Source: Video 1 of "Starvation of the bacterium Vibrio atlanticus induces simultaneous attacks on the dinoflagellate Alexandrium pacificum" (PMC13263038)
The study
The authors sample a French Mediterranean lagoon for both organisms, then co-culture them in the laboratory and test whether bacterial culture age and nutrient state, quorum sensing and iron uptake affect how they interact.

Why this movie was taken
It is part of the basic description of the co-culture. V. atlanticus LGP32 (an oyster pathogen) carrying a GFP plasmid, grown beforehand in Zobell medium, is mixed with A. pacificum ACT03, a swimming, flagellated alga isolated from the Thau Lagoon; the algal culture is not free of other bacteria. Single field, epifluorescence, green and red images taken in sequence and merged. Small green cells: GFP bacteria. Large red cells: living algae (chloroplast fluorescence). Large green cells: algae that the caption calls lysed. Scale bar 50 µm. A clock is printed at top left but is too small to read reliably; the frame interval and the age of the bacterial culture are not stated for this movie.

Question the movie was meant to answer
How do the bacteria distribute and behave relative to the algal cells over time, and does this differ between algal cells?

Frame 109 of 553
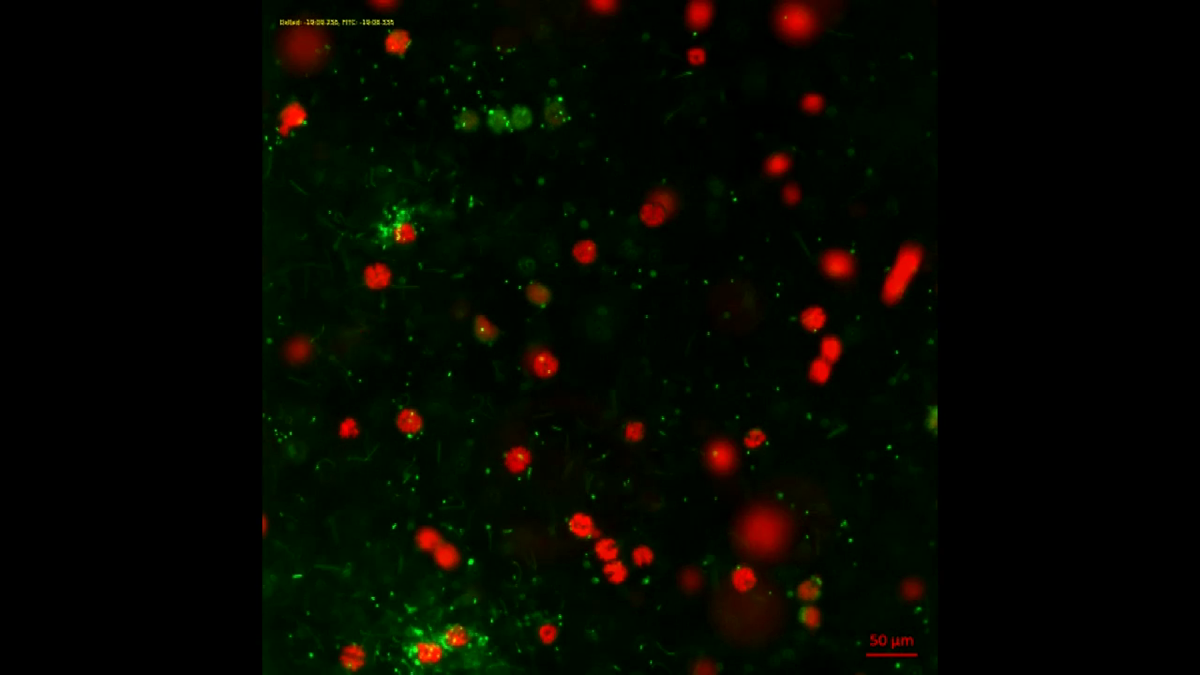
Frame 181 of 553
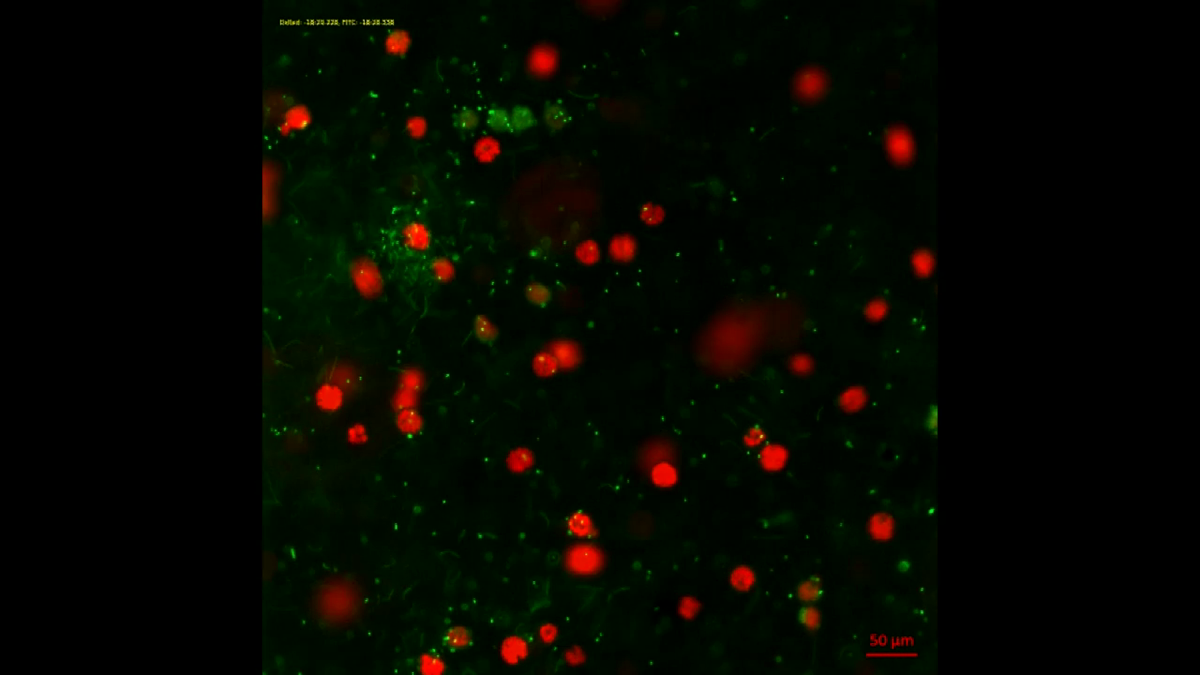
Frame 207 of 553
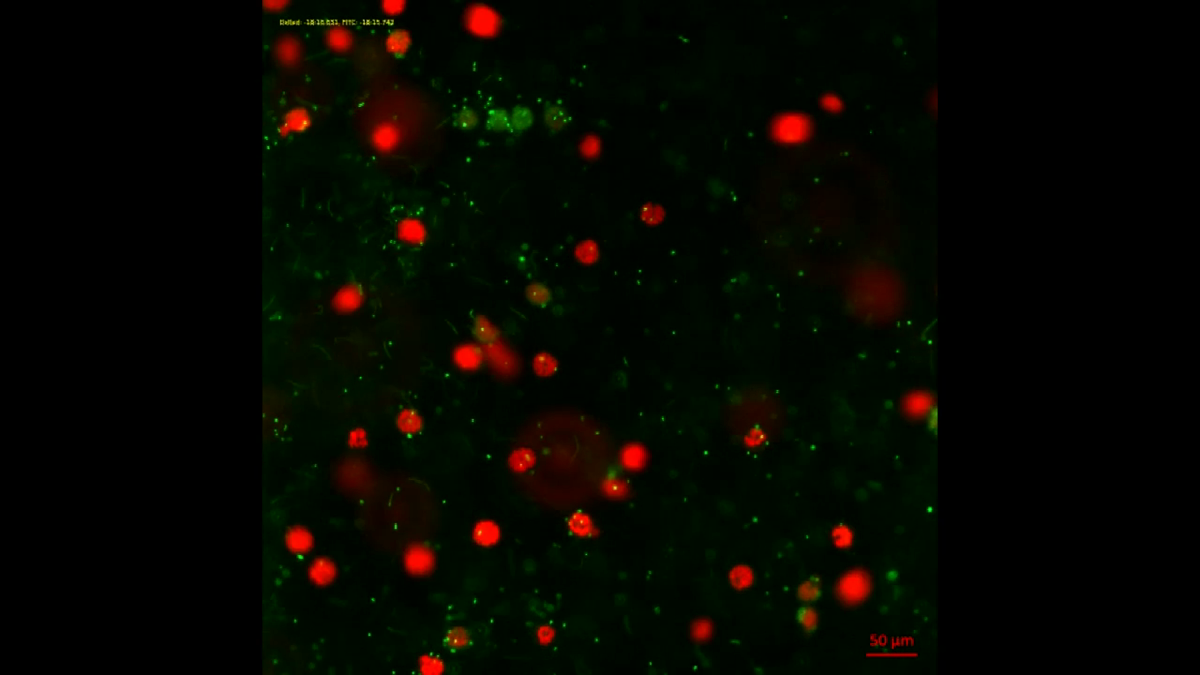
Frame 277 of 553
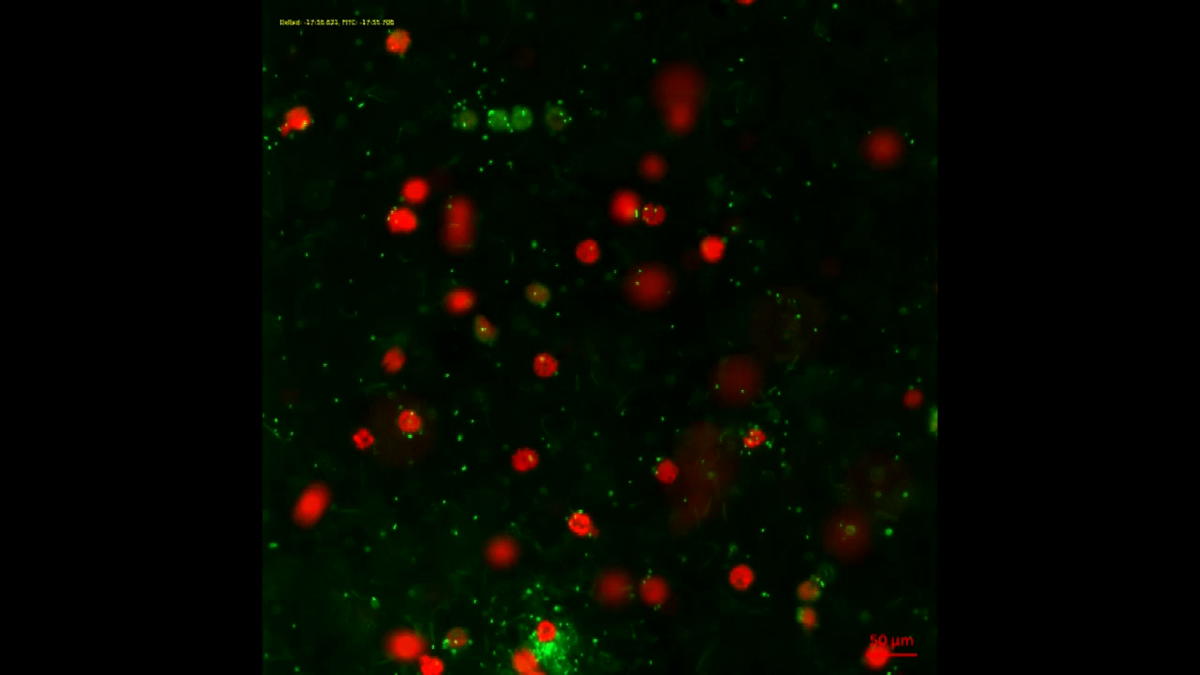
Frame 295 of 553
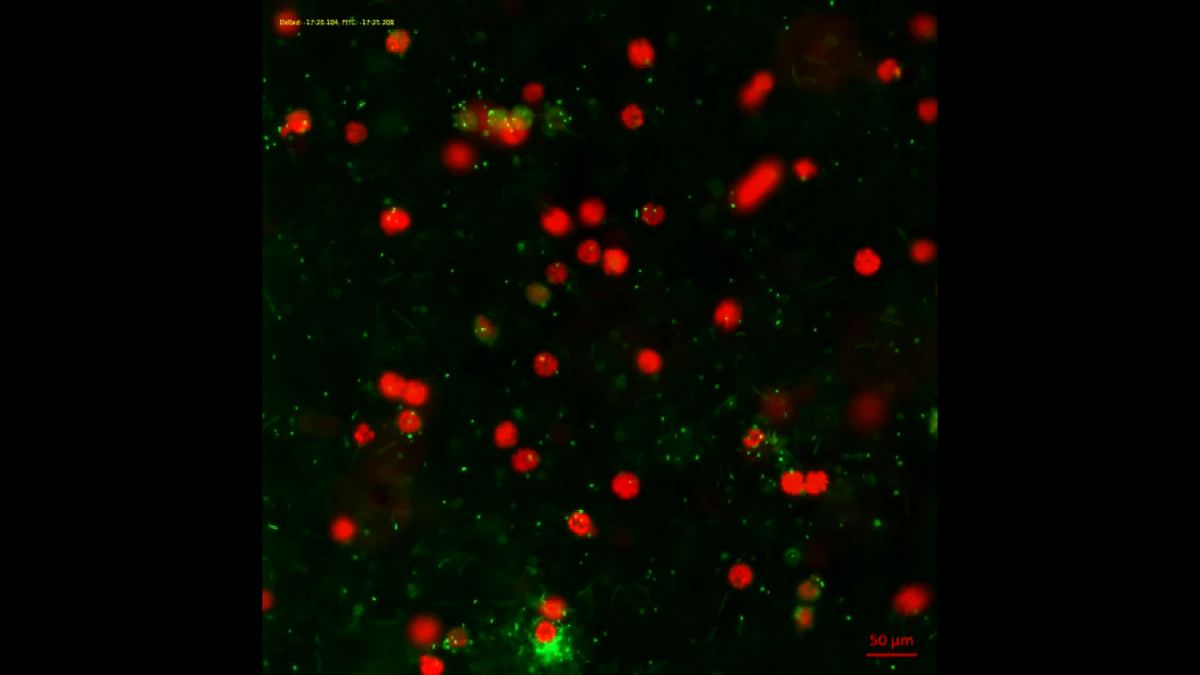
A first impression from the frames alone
Each swarm coincides with a lasting switch of its host between a small, dim state and a wide, bright state. Seen: each host is narrower, dimmer and more mottled on one side of its swarm in time, and wider and brighter on the other. The new state persists without the bacteria, while many unswarmed still algae do not change. The wide, bright state resembles the swimming algae, and the small, dim state resembles the other still algae. Inference: a swarm may mark the minute when an alga passes between a healthy-like state and a spent one. In displayed order this is swelling or disturbed photosynthesis. If the movie is reversed, it is shrinkage and loss of signal while contents leak, which would also supply the attractant. Loss of the theca or a change of height relative to the focal plane could contribute.

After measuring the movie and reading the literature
Swarmed algae glow brighter in red
In all four algae that could be seen before their swarm, the red pigment glow rose while Vibrio gathered on them and stayed up in the three that could be followed afterwards, while none of 13 unswarmed still algae brightened; clear widening beyond what image clipping produces was seen in only one, and probably a second.

Most bacteria in this film are scattered, but five times a dense swarm forms on one stopped alga. The first reader saw that hosts differ before and after. That holds for brightness; for width it holds only partly.

No z-stack, dye, yield measurement or vibrio-free control is available, so cause and mechanism are untested. I reduced the film to about 90 distinct images, 3.4 s apart, and tracked 19 still algae. Integrated red rises in 4 of 4 hosts with a visible earlier state: 50 to 125, 50 to 98, 48 to 97 and 74 to 135. None of 13 unswarmed still algae rises by more than 6%. Three of the four stay bright after the bacteria leave, one of them judged by eye; for the fourth the film ends too soon.

Two cells do not fit neatly. H1, already swarmed when filming starts, shows no lasting rise. Its neighbour M, surrounded by bacteria and perhaps also a target, later fades to a third of its red.

Red is clipped in bright hosts, which widens a blurred disc. Amplifying and clipping the pre-swarm images reproduces much of the widening in two hosts; only H2 clearly and H3 probably exceed it. In nearly unclipped Video 2, two of two hosts brighten, by about 60% and 40%, with diameters up only 7-14%; the one control stays level. Yet host 2 there brightens mostly while few bacteria are near. Focus cannot easily double integrated light while edges stay sharp, though H2 softens. Bleed-through fails because red outlasts GFP.

The signed clock rises and dying yellowish cells lose red in displayed order, so I take that order as real. The bright state follows the swarm and is not a sign of health. Thumbnail panels suggest later greening at two host positions, but also at one unswarmed position, so a link to death is not shown.

An acute response, such as disturbed photosynthesis with some swelling, is plausible; inhibition of photosynthesis by an algicidal bacterium is known in a related alga over hours. Red slightly leads bacteria in one host and lags in another, so injury may attract the swarm or follow from it.

The source pictures the change in Fig 2D without comment and reports empty thecae in under 60 s, whereas the hosts followed here remain full. Figure 4 and the figure supplements were not opened. The claim covers four hosts in one field plus two in Video 2, one strain pair.

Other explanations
1. Focus or height change (about 0.15 as main cause): against, integrated red about doubles, edge sharpness holds in H3, H4 and H5 and neighbours do not change. For, H2 softens (0.184->0.149) and moves about 11 px. No z-stack.
2. Clipping creates the width (true in part): gain plus clipping explains much of the apparent widening in H4 and H5 and some in H3. It does not create the brightening, which recurs in Video 2, where equivalent diameter rises only about 7-14% (control about 2%).
3. GFP bleed-through: against, red stays high in H3 and H4 when GFP is back to baseline, and low-green pixels brighten in Video 2. Below 0.05.
4. A swimmer settling on the host: against, H3 and H4 hold position within about 2 px and change gradually. H2 is least certain. Below 0.05 overall.
5. Reversed movie, shrinkage and signal loss: against, the clock and fading cells. About 0.05.
6. Theca loss or protoplast escape: could explain H2's shift and Video 2 host 1 elongating; no wall stain. Possible contributor, about 0.15. The Video 4 target shows no obvious swelling (by eye), which counts against general swelling.
7. Injury first, swarm attracted by leakage: fits all the data as well as injury by the swarm, and H3 (red slightly first) and Video 2 host 2 lean this way. Cannot be separated.

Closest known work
Nearest opened paper besides the source: PMC4585090 (opened in passages), Deinococcus Y35 on Alexandrium tamarense: Fv/Fm falls within 4 h, compared by the authors with DCMU, and pigments fall. Same: an algicidal bacterium disturbs photosynthesis in Alexandrium. Differs: bulk culture, hours, no swarm, no single-cell brightening.
PMC13263038 (source, opened): same movies; reports swarm, immobilisation and lysis, not the rise in host red.
PMC6195506 (opened in passages): tetrabromopyrrole causes rapid stress and death in phytoplankton; my word search found no chlorophyll brightening or swelling. Differs: purified compound, bulk cytometry.
Not opened (abstract openings only): PMC3953379, PMC4304249, PMC9024950 (algicidal effects on Alexandrium); PMC7591879 (stress ecdysis). Blackburn 1998, bacteria around lysed ciliates, is cited by the source and was not opened.
What is left as new: the single-cell rise in host red during the swarm, within about 24-41 s, lasting after bacteria leave, in 4 hosts of one field (2 more in Video 2). That blocked photosynthesis raises fluorescence and that injured cells swell is general knowledge.

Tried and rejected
First automatic track excluded bright, irregular hosts (H2 late, B); a looser filter was used, and H2 still fails after about frame 260, so its persistence is judged by eye. First Video 2 track started at wrong coordinates and gave nonsense; redone in a check. Q, near H5's swarm, is usable only to about frame 415, so it is a weak bystander control. H5 narrows before its swarm (23.2->21.4 px), but unswarmed I also loses integrated red (96->81), so no warning sign is claimed. A fixed order of red and GFP was tested and not found. Widening as a general claim was narrowed after the clipping simulation. Ten literature searches were not all needed; eight found no paper reporting the same step.

